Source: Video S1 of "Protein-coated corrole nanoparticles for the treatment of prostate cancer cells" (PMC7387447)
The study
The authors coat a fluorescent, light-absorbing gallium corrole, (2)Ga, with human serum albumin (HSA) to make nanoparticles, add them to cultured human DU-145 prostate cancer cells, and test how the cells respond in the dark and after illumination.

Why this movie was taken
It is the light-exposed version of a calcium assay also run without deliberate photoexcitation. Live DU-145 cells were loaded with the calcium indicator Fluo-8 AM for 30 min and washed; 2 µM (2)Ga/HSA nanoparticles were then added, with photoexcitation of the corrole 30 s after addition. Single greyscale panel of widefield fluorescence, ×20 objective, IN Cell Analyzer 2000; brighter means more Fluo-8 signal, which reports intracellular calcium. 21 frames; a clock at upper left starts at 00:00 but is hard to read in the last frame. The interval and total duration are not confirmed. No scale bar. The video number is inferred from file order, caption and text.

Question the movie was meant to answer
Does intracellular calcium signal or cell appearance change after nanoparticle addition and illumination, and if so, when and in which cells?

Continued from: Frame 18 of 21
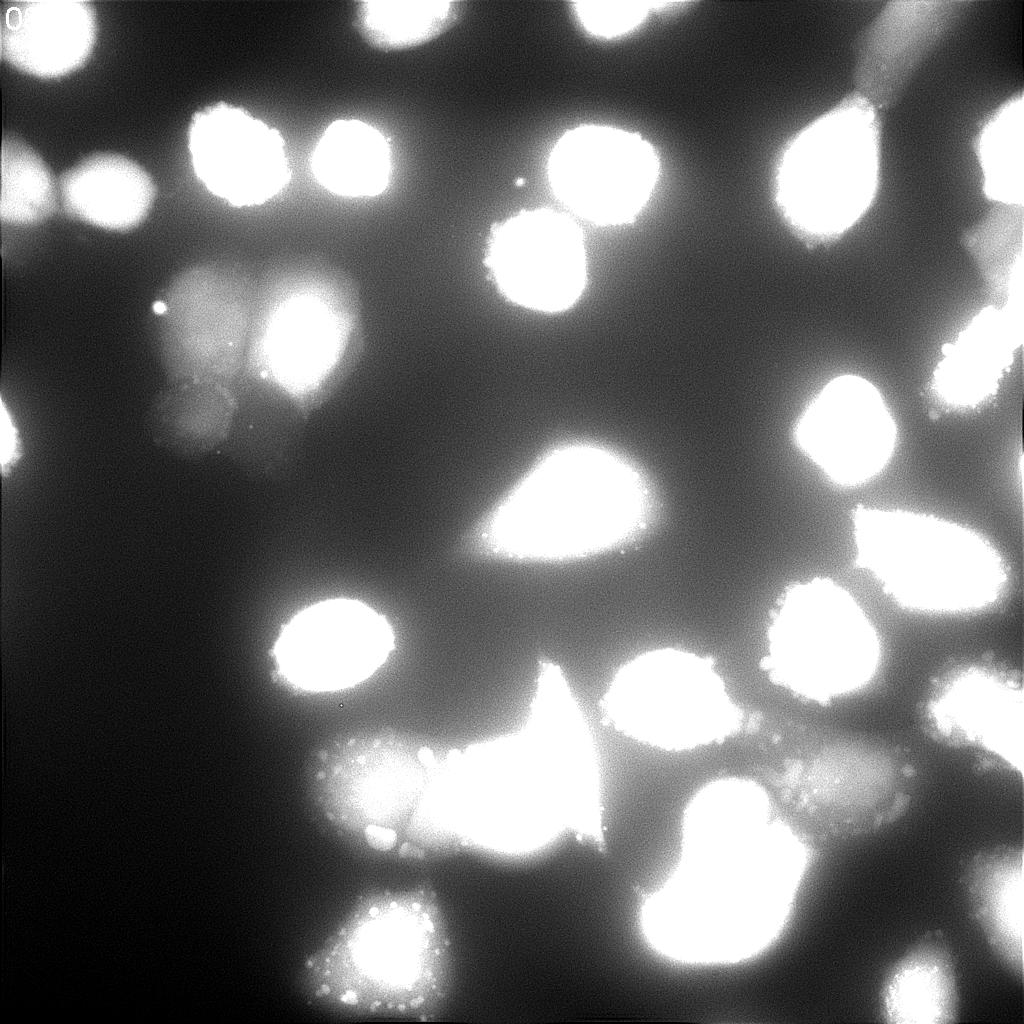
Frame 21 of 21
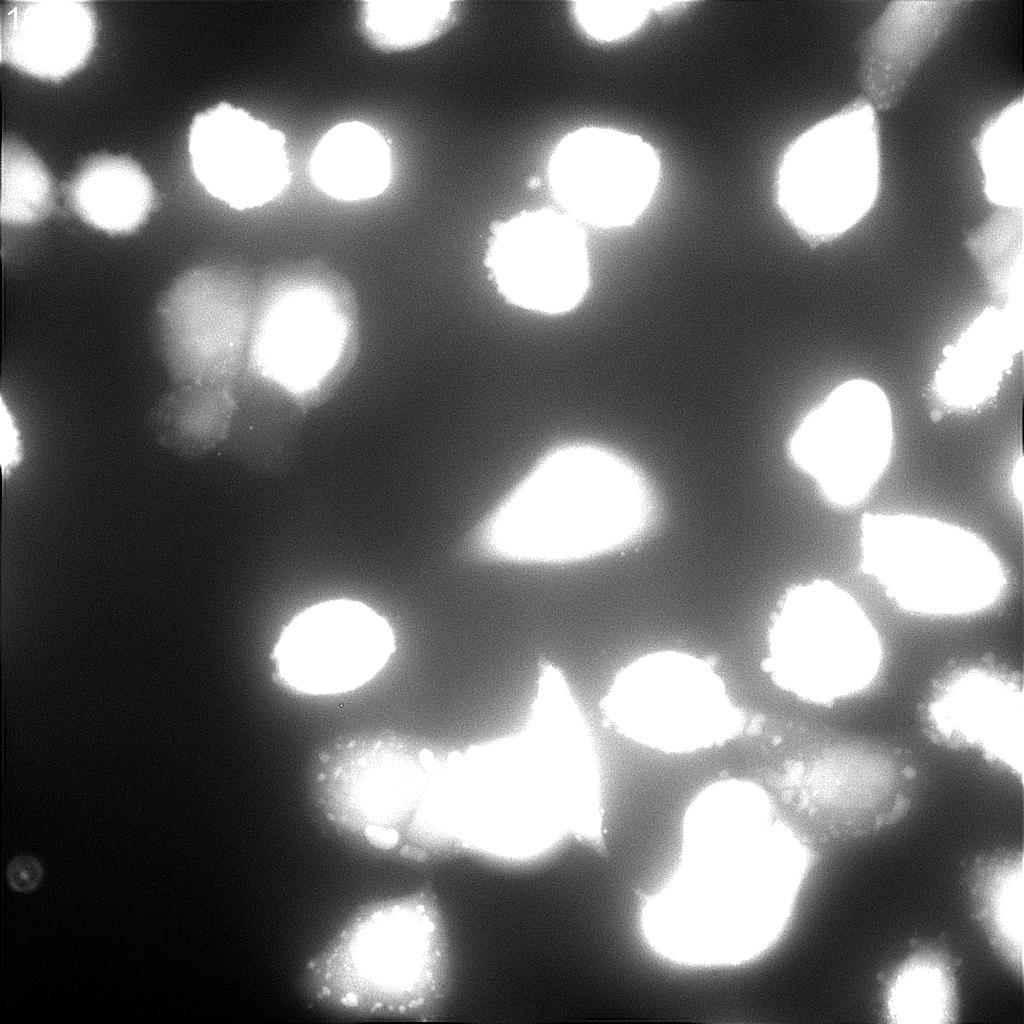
Calcium overload persists to the last frame, at 10:00, while cell shape keeps failing around it. The smooth round cell at right turns from a diamond into three broad lobes after 08:30, bulging at top and base as notches deepen between them, and its outline is now about 40% larger than at 04:00. This fits a contracting cortex squeezing cytoplasm into weaker regions, perhaps with swelling or flattening. The right-hand cell of the upper-left edge pair tightens into a rounder body with a fringe of fine blebs, and the granular and lower-right corner cells extend their saturated areas.

In the left-hand group, the upper dim cell brightens well beyond the local haze, so it is probably loading calcium itself, later than its neighbour.

No general recovery is visible, and retained dye argues against widespread lysis. Rapid, uneven calcium entry or release followed by blebbing fits photodamage: the same field without deliberate excitation rose only slowly, and the HSA-only movie lacks a surge. That makes excited (2)Ga the likeliest cause, but a light-only control is still needed, and cell death is not shown.

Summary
DU-145 cells keep cytosolic calcium low by pumping it out of the cell and into stores; when entry or release outruns the pumps, Fluo-8 brightens. At 00:00 most spread cells are dim and several rounded cells are already bright. By 00:30 most cells have surged, many to saturation, and by 01:00–01:30 slower cells join them, including two in the left-hand group. Most cells that can still report a change then dip and climb again, each on its own schedule: the spindle cell is lowest at about 02:30, the granular lower-left cell at 03:00–03:30, and the upper-edge and corner cells at 04:30. The second climb equals or passes the first peak in many of them, and by 10:00 most of the field is saturated.

Calcium probably also drives actomyosin contraction. Small blebs appear from the first minute, cell edges draw in from about 04:00, and one smooth round cell becomes three-lobed by 10:00. Most cells stay bright and retain dye at the end, so lasting recovery and widespread lysis are both not evident.

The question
The movie answers it, with limits on cause. Intracellular calcium signal clearly rises and cell appearance changes. The main rise falls between frames 1 and 2 (00:00–00:30), with recruitment in frames 3–4, a partial dip in frames 5–10 and slower loading to frame 21. It affects most rounded, spread and spindle cells; only the two lower cells of the left-hand group stay faint. Blebbing begins in frames 2–3; retraction, rounding and large bulges are clearest in frames 9–21.

The companion movie of 2 µM (2)Ga/HSA without deliberate excitation shows this same field and appears to run just before this one. There the median cell signal rose about a fifth in nearly ten minutes; here it doubled in 30 s. The HSA-only movie, on other cells, shows no surge. Excitation of (2)Ga is therefore the likeliest trigger, and the particles were probably present before frame 1. In another system, light-excited protoporphyrin at the cell surface also raised Fluo-4 calcium signal (PMC10510147). The light pulse is not marked, no light-only calcium control was examined, and the particles' own slow effect continues underneath. Saturation hides peaks and partial recovery, and Fluo-8 gives no absolute calcium concentration. Cell death is not shown.

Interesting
1. Calcium dips and rebounds in most unsaturated cells, at different times. This may be a first wave cleared by pumps, then a second phase as pumps or stores fail. (2)Ga collects in the endoplasmic reticulum and lysosomes after 24 h (PMC6381154), so store damage is a candidate, though uptake here is far shorter. Confidence is high for the pattern, low for the cause; thickness changes could contribute. Test with a ratiometric indicator at lower exposure, calcium-free medium and SERCA inhibition.

2. Touching cells of the left-hand group respond very differently: one surges, dips and saturates at its core, a second follows weakly and late, and two stay faint. Calcium may pass poorly through their junctions, with each cell's particle load, dye load or pump capacity setting its response. Confidence is high for the pattern, low for the cause. Test by imaging corrole fluorescence per cell alongside calcium, plus dye-transfer assays.

3. One round cell is scalloped early, smooth by 04:00, then broadly lobed and about 40% larger in outline by the end. Its cortex may shift from many small blebs to a few large bulges as actin attachment or contractility changes; in colon cancer cells a calcium ionophore exaggerates blebbing and makes blebs fuse (PMC7817837). Confidence is high for the shape change, low for the mechanism, since it is one cell. Test with LifeAct and membrane markers, using blebbistatin or ROCK inhibition.

